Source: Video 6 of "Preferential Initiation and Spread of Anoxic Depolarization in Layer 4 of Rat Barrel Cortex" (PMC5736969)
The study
The authors deprive 400 µm thick live brain slices from 16-23-day-old Wistar rats of oxygen and glucose to mimic ischemia. They follow anoxic depolarization (AD), a collective depolarization of neurons, with electrodes and by imaging transmitted light.

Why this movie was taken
It belongs to a set in which slices were surgically cut above, below or through cortical layer 4 (L4). Here the caption says below L4; the printed L4 label is almost level with the horizontal line in the frames, so the exact cut depth is hard to confirm. No dye is used; light is 775 nm. Left panel (OIS): intrinsic optical signal, the change in light transmittance from baseline, brighter when transmittance rises. Right panel (AD Front): same field, the signal's first derivative in false colour, blue low to red high. L2/3, L4 and L5/6 are marked between panels. The clock runs 0 to 100 s, about 1 s per frame; its zero is not defined. Playback 5×. No scale bar.

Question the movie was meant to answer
With this cut in place, where and when does the optical signal change in the layers on either side of it?

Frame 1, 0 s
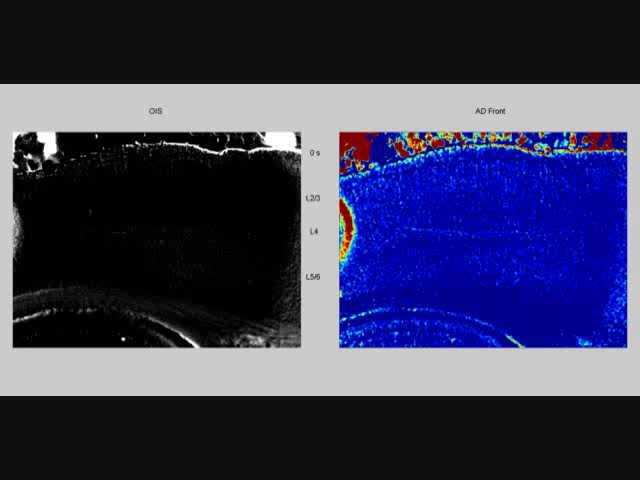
This slice holds a full-depth strip of barrel cortex, from the pial surface through L2/3, L4 and L5/6 to the arched white matter beneath. Its neurons and glia normally spend much of their ATP on the Na⁺/K⁺-ATPase, which holds K⁺ inside and Na⁺ outside. Without oxygen and glucose the pumps fail, K⁺ and glutamate build up outside the cells, and past a threshold neighbouring neurons depolarize together. Ions and water then enter, and in other slice work the swollen cells scatter less light, so transmittance rises. Light therefore reports AD indirectly, with no direct voltage reading. The cut, probably the thin line running along the cortex near L4, severs axons and dendrites linking the layers, testing whether AD on one side depends on the other.

Most of the cortex has not yet depolarized: its transmittance is near baseline and its derivative low on both sides of the line. At one side edge of the field, however, tissue around L4 depth is already brighter, edged by a convex rim of high derivative. This is probably an AD front entering the view, so the event began before clock zero, and its origin may lie outside the field. The faint brightening at the opposite edge lacks such a rim, so its cause is unclear.

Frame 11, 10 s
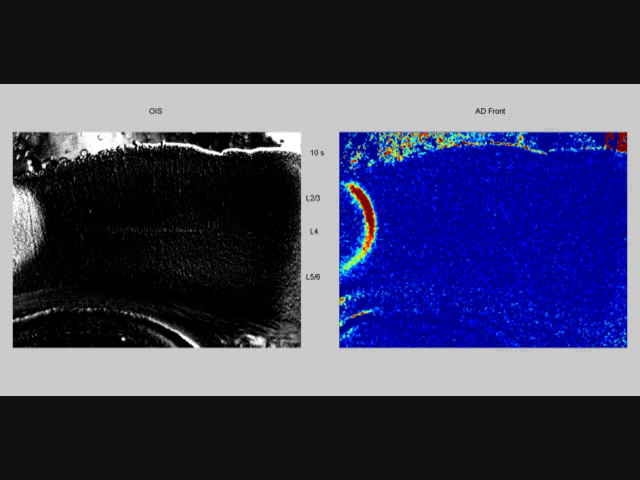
The AD wave is advancing sideways through the cortex, confirming that the rim seen at 0 s was a moving front. The bright tissue has pushed further in from the side edge and widened from around L4 to reach L2/3 and upper L5/6. The derivative is high only at the rim, while tissue behind it stays bright, so cells there probably swell within seconds and remain swollen. Without energy, they cannot pump the ions back out. K⁺ and glutamate released at the front probably recruit the next neurons. The rim is stronger through L2/3 and L4 than at its deep end, suggesting slower or weaker swelling there.

The front crosses L4 depth as one arc, but it has not reached the visible line, so it does not yet test the cut. Ahead of it, L4 and L5/6 brighten faintly and gradually without a rim, perhaps from slow swelling before depolarization, though lamp or focus drift is possible.

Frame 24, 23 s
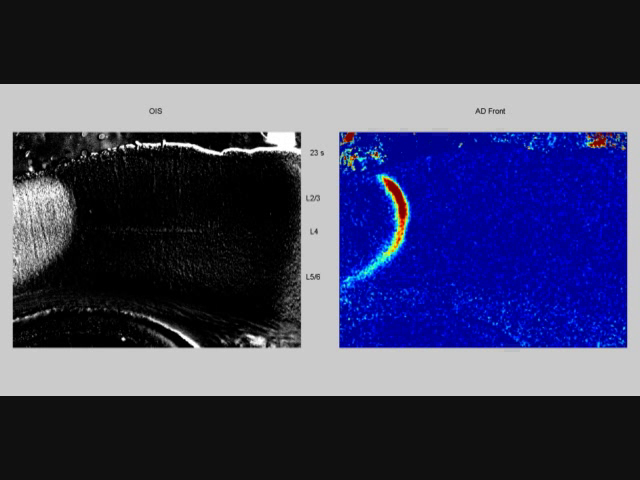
The AD wave keeps recruiting cortex sideways at a nearly steady pace, as expected if each newly depolarized patch releases enough K⁺ and glutamate to trigger the next, rather than a single source weakening with distance. The tissue behind it stays bright, so its cells have not recovered their volume.

The layers are not keeping equal pace. L2/3 and L4 lead, with the strongest derivative now mostly in L2/3, while the L5/6 limb trails obliquely and is weaker. Deep cells are therefore being recruited later and probably swell more slowly. Denser neuropil with less extracellular space in the upper layers could explain this, but so could the angle of the incoming wave. A thin strip under the pia, probably layer 1, and the white matter show no comparable brightening; both hold few neuronal cell bodies.

The front has only now neared the close end of the visible line, so this lag cannot yet be blamed on the cut, unless the cut extends further than it appears.

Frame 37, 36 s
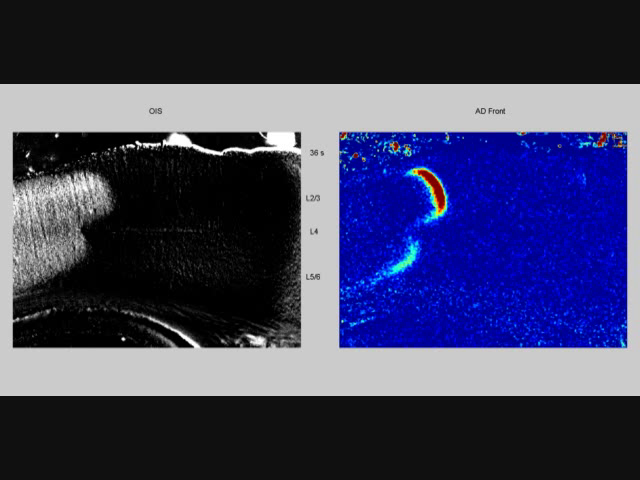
The AD wave has split at the line near L4 and now travels as two fronts. Its derivative thinned at that depth by about 27 s and broke by 30 s. The upper front crosses L2/3 at roughly its earlier pace, while the L5/6 front advances about half as fast and stays weaker. Between them, cells beside the line have hardly been recruited, leaving a dark notch.

The cut probably causes the split: damaged cells release little K⁺ and glutamate, and bath fluid in the gap may dilute what healthy neighbours release. L4 therefore no longer leads as it did at 23 s, and the notch starts slightly before the visible line, so damage may extend further. Losing input from the upper layers may slow L5/6, though it lagged before the line was reached. The deep front continues from already depolarized cortex, so it shows that L5/6 can carry AD, not that it can start it.

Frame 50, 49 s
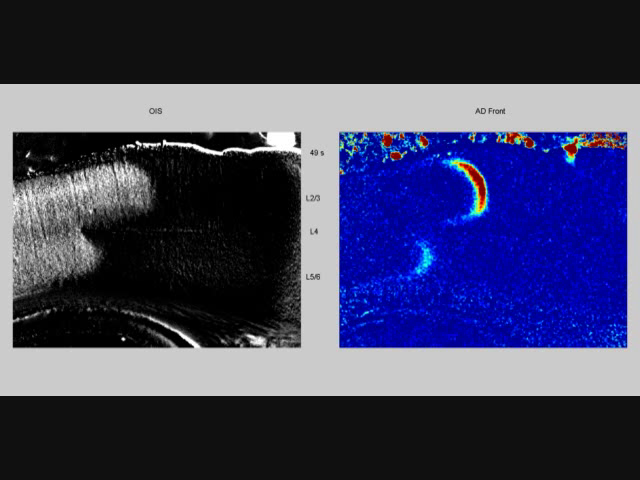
The AD wave is self-sustaining above the cut and still advancing, more slowly, below it. In L2/3 the front keeps a strong, narrow derivative and a nearly steady pace, so these cells recruit their neighbours without the deep layers. The L5/6 front covers about two-fifths of that distance, at an even pace, while its oblique limb toward the white matter fades and leaves a short, weak patch. Deep cells therefore still ignite their neighbours, which supports my suggestion at 36 s that L5/6 can carry AD.

Before the line, the leading upper wave drew the deep front along obliquely, so it swept along the cortex faster. Measured at right angles to the front, deep recruitment is only about a tenth to a fifth slower now than it was then. Lower excitability of deep tissue could therefore explain much of the slowness. A small convex front, which must raise K⁺ and glutamate in more tissue than feeds it, and lost input from above could add to it, and weak swelling could hide some depolarization.

No new front appears beneath the line where L2/3 has already depolarized, so the cut probably blocks downward spread. Just above it, a faint trailing derivative suggests that cells are recruited late and weakly.

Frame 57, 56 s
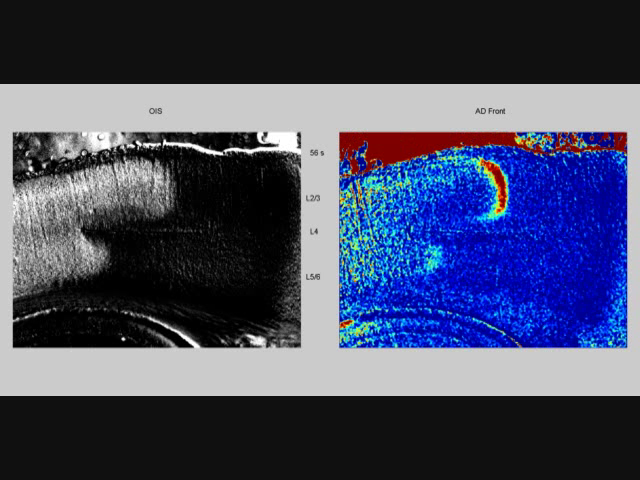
The AD wave continues above the cut, where L2/3 cells recruit their neighbours at about the earlier pace behind a strong, narrow derivative. The L5/6 front still creeps forward, at about two-fifths of that speed and with no sign of slowing. Its patch is small and weak, so deep cells either swell less or are recruited less synchronously, but each still triggers the next.

The notch tip beside the line has not moved. Just above the line, the L2/3 wave has left a dim band that brightens late and only to a fraction of the L2/3 level, while tissue at and immediately below the line stays dark. Cells in the band have probably swollen little or depolarized only in part, consistent with cut damage or dilution of K⁺ and glutamate by bath fluid. No front starts beneath the line, so L2/3 still does not ignite the deep layers.

The derivative speckle appearing from about 54 s over already depolarized cortex is probably slice movement or a bath or light change, since the bath and white matter edges change too; it is not evidence of a second depolarization.

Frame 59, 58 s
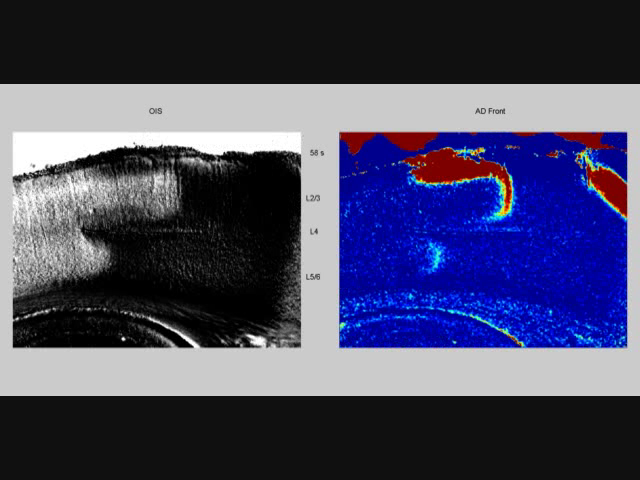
The AD wave continues as before: L2/3 cells recruit their neighbours behind a narrow, high-derivative rim that moves a little further in these two seconds, while the small, weak L5/6 patch keeps creeping at about two-fifths of that pace. No front starts beneath the line, so two seconds add little to the test of the cut.

The large high-derivative patches under the pia and at the far upper edge of the slice are probably not neurons depolarizing. They cover much more cortex in one second than the front does, and beneath the pia the derivative reverses sign from 57 to 58 s. The bath turns bright and upper L2/3 behind the front briefly darkens, so moving bath fluid or its surface probably altered the light. This darkening should not be read as cells recovering their volume.

The speckle over depolarized cortex has vanished while that tissue stays largely bright, supporting the movement or bath explanation given at 56 s.

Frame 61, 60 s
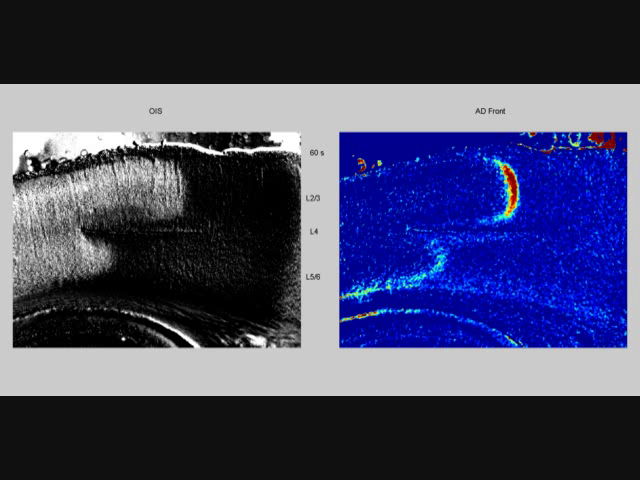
L2/3 cells are still recruiting their neighbours above the cut. The narrow, high-derivative rim moves a little further and is nearing the far end of the visible line. Its deep end bends backward just above the line, consistent with cells there being recruited late or swelling weakly. No front starts beneath the line, so L2/3 and L5/6 remain uncoupled along it. Beyond its far end, intact tissue could let AD spread into the deep layers, which would test whether the cut is the barrier.

The L5/6 front keeps creeping at its earlier slow pace, too little to stand out over two seconds. At 60 s the derivative suddenly outlines the whole deep border of depolarized cortex, including the faded limb along the white matter. This probably reflects slight movement or a light change, since it appears within a second and the white matter edge responds too; some late deep swelling remains possible. Upper L2/3 was bright again by 59 s, supporting a bath cause for its brief darkening.

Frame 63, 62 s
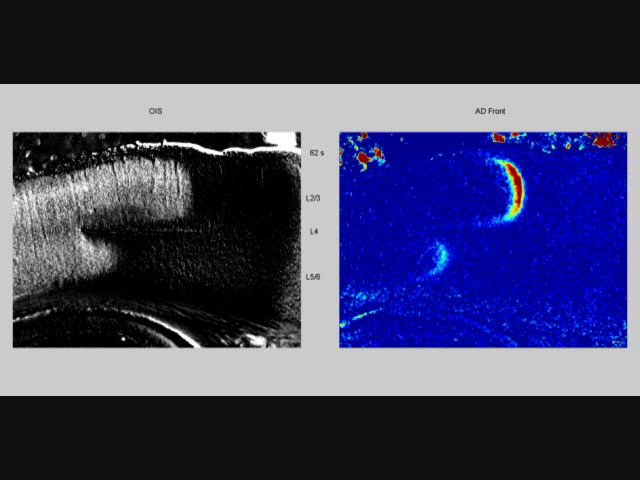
L2/3 cells keep recruiting their neighbours above the cut, and the strong, narrow derivative rim has moved a little further, to just short of the visible line's far end. Its deep end still curves backward above the line, and no front starts in the deep layers beneath it. The test of spread around the cut's far end has therefore not yet begun.

In L5/6, a small convex patch of weak derivative persists at the tip of the depolarized tissue, which keeps creeping forward at about two-fifths of the upper pace. The outline along the rest of the deep border vanished by 61 s, so it was probably movement or a light change. This makes the late deep swelling I left open at 60 s less likely. The patch outlasts that disturbance, so it probably marks real, steady recruitment of deep cells.

Cortex behind both fronts stays bright, but L2/3 depolarized earliest has dimmed by roughly a tenth since its peak, while newly recruited L5/6 still brightens. A light change would affect both, so the dimming is probably a tissue response. It need not mean lost volume: in other slices, dendrites bead behind AD and scatter more light (PMC4011844).

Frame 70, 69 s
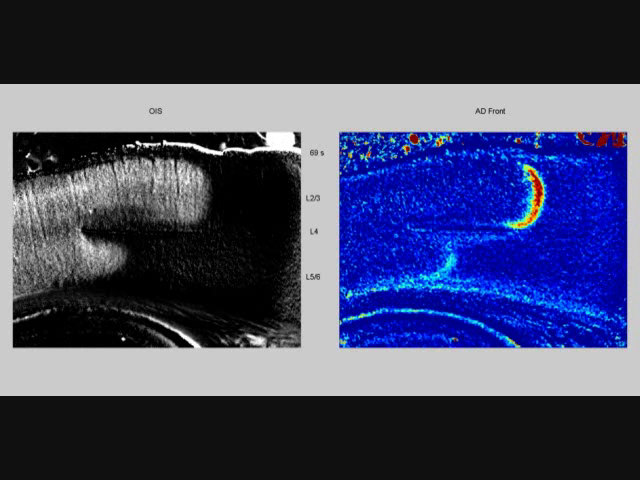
The L2/3 wave has just passed the far end of the visible line, so the test of spread around the cut is beginning. The upper front keeps roughly its earlier pace, and its deep end has strengthened and grown down almost to the level of the line. Cells just above the line here begin to swell about 7 s after the L2/3 cells above them, late but more strongly than in the dim band further back, probably because damage or dilution by bath fluid lessens toward the cut's end. No rim has yet turned into L5/6.

Deep cells are still recruiting neighbours: the L5/6 front advances at a little under half the upper front's pace. Its weak derivative still suggests slower or smaller swelling.

The faint derivative along the line and deep border at 69 s comes with a sharp outline of the white matter, so it probably reflects slight slice movement. Tissue beneath the line shows no matching rise in transmittance.

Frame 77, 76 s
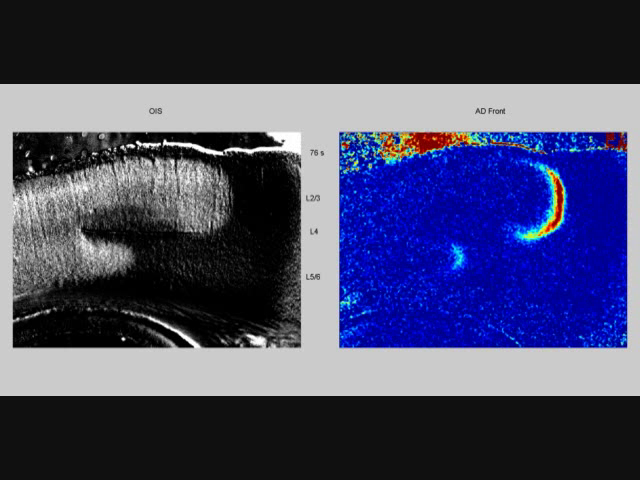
AD is beginning to spread around the far end of the visible line, so the test of the cut is under way. As the L2/3 wave moves on at about its earlier pace, the deep end of its rim sinks steadily, and by 76 s it lies slightly below the line's level. Cells there are recruited only where the line ends, although L2/3 above it depolarized many seconds earlier. This supports the cut as the barrier: L2/3 can ignite deeper tissue where neuropil is probably intact, letting K⁺ and glutamate diffuse downward. Downward recruitment is slower than sideways and so far shallow. The rim has not entered most of L5/6 or turned back beneath the line.

The separate L5/6 front still creeps forward, a bit over a third as fast, with a small, weak derivative patch. The outline of the line and deep border seen at 69 s vanished within about a second, supporting slice movement rather than deep swelling.

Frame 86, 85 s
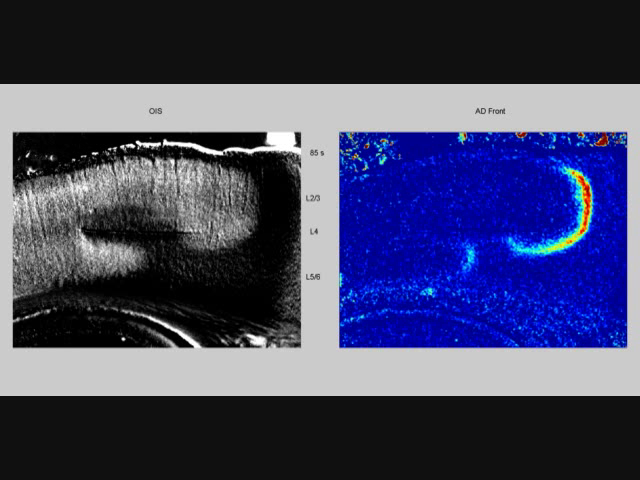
AD has now rounded the far end of the cut and is turning back beneath it. The rim's deep end sinks into upper L5/6 at a little over half the wave's sideways pace, then hooks backward. By 85 s, transmittance has risen under the last part of the visible line. Those cells stayed dark while L2/3 directly above them depolarized, and are recruited only from the side, through probably intact neuropil. This strengthens the case for the cut as a local barrier. It also shows that L5/6 here can depolarize when a broad front of neighbouring tissue probably supplies enough K⁺ and glutamate. The sinking rim outpaces the creeping deep front, so low excitability alone does not explain the earlier slow spread, unless L5/6 differs between the two places.

The original L5/6 front keeps creeping toward the hook at about 40% of the upper front's pace, its weak patch now reaching slightly closer to the line. A strip of unrecruited tissue still separates them. Outlines of the line and white matter at 80 s came and went within a second or two, again suggesting slice movement.

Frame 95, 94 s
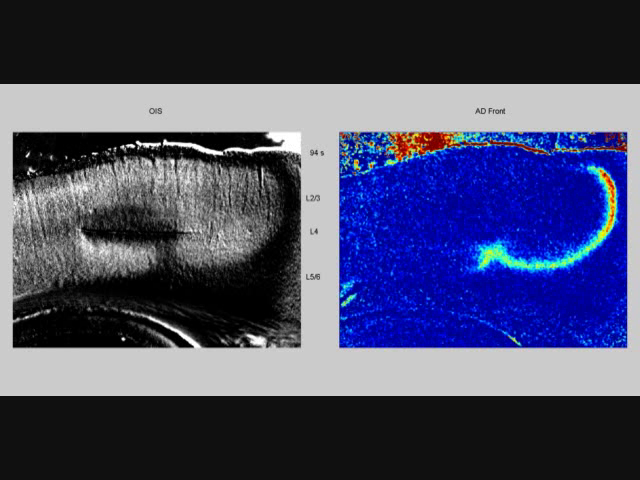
The two AD fronts have met beneath the cut. From 85 s, the L5/6 patch crept forward at about half the L2/3 wave's pace while the hook advanced toward it at a similar speed. By 92 s only a narrow gap remained, and by 94 s their rims join. The last gap closes quickly and the derivative rises at the junction, probably because K⁺ and glutamate from both sides add up and push the remaining cells over threshold together. These deep cells were thus able to depolarize once neighbours beside them did, although L2/3 above had depolarized tens of seconds earlier, as expected if the cut blocked drive from above. Their threshold may also have fallen as energy ran down. They are only starting to swell, so a dark strip still separates the two bright regions.

The wave continues sideways beyond the cut, strongest in L2/3, while its deep rim sinks further into L5/6. Deeper L5/6 remains unrecruited. Just above the line the dim band persists, and the line with a thin margin below it stays dark, consistent with damage or weak swelling. The sharp derivative along the pia and white matter probably reflects movement or bath changes.

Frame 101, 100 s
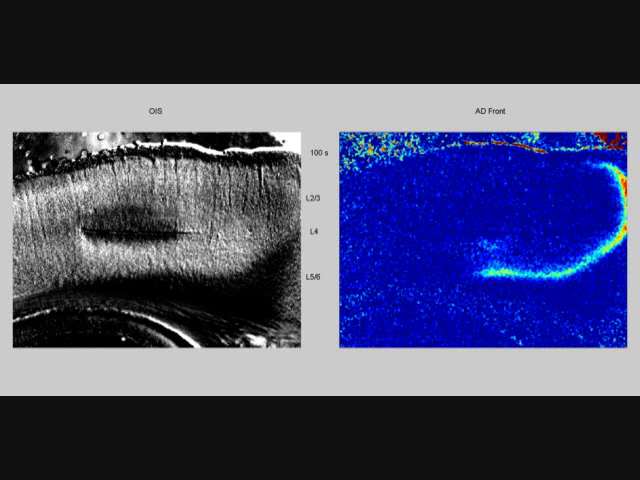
The two AD fronts have merged into one beneath the cut, so recruitment there is nearly finished. The derivative at their junction peaks at about 95-97 s, then fades, while the dark gap between the two bright regions fills as its cells swell. Neither front continues into tissue the other has already depolarized, as expected if those cells, without energy, cannot restore their ion gradients and depolarize again.

What remains is a single smooth rim sinking slowly toward the white matter, while the L2/3 front reaches the edge of the field. The deepest L5/6 is still unrecruited when the movie ends, and the old deep border further back shows no renewed derivative, so AD there has probably stalled or swelling is too weak to see.

Tissue hugging the cut differs on its two sides. The band just above it stays dim, at about a third of the L2/3 level, whereas the line and a thin margin below it never clearly brighten. Overall, upper-layer AD crosses the field without deep support, whereas L5/6 beneath the cut is recruited only from its two ends. This supports a local barrier, although one slice cannot separate severed connections from damage or dilution.

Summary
Without oxygen and glucose, Na⁺/K⁺ pumps fail. K⁺ and glutamate released by depolarizing neurons probably recruit their neighbours, though how the wave regenerates during ischemia is still debated and blocking glutamate receptors usually only delays it (PMC9259543). Swelling cells let more light through, so the signal reports AD indirectly. A front was already entering the field at L4 depth at 0 s, and by 10 s it spanned L2/3 to upper L5/6. At about 27-30 s it split at the close end of the visible cut. Above the cut, L2/3 cells carried a strong front at nearly constant pace to the field edge by 100 s. Below it, a weak L5/6 front crept steadily at about two-fifths of that pace. The upper wave passed the cut's far end at about 69 s, sank below its level by 76 s and turned back beneath it by 85 s. The two fronts joined at about 94 s and merged by 100 s. Depolarized tissue stayed bright, but L2/3 dimmed by roughly 10-15% after its peak. In other slices, dendritic beading behind AD scatters light (PMC4011844), and slice volume keeps growing (PMC6305551), so dimming need not mean recovery.

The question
Transmittance rises first and fastest above the cut, crossing L2/3 at a steady pace (36, 60 and 76 s). Below it, tissue brightens late and only from the two ends: slowly from the entry side (36-92 s), then also from the far side (85 s), until the fronts meet (94-100 s). No front crosses the line, although L2/3 above depolarizes many seconds earlier.

The movie answers where and when clearly, but dependence between layers only partly. Upper layers propagate AD without deep support along the cut, and L5/6 carries an arriving front without support from directly above. Independent initiation is untested because AD enters from outside the field. The cut's depth is uncertain, and one slice without an uncut control cannot separate lost connections from damage or dilution.

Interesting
1. The cut and a thin margin below it stay dark to 100 s, and a wider band above it reaches only about a third of the L2/3 level. Those cells may be dead, protected by bath fluid, or depolarized with little swelling. Dark tissue also hugs the cuts in two other slices of the set, which favours a local effect of cutting. The dark and dim zones are certain; their cause is not. Patch recordings, K⁺ electrodes and a dead-cell dye there would distinguish these.

2. The L5/6 front is slow and weak, but measured at right angles to its edge it was already about half as fast as L2/3 before the cut, and was at most a fifth slower beneath it. Deep tissue also carried a slower front in the slice with a cut through L4, before that front met the cut. Low deep excitability is therefore likely to contribute. Yet the rim sinking beyond the cut's far end moved faster, so lost drive from above, front curvature or regional differences may matter too. Fully separated deep slabs, glutamate-receptor blockers and local K⁺ measurements could test it.

3. The deepest L5/6 stays dark, and the old deep border stops short of the white matter. AD may stall there, or swelling may be small; on the far side, the rim was still sinking when the movie ended. Confidence is moderate for a stall at the old border. Longer imaging with deep voltage recordings would decide.

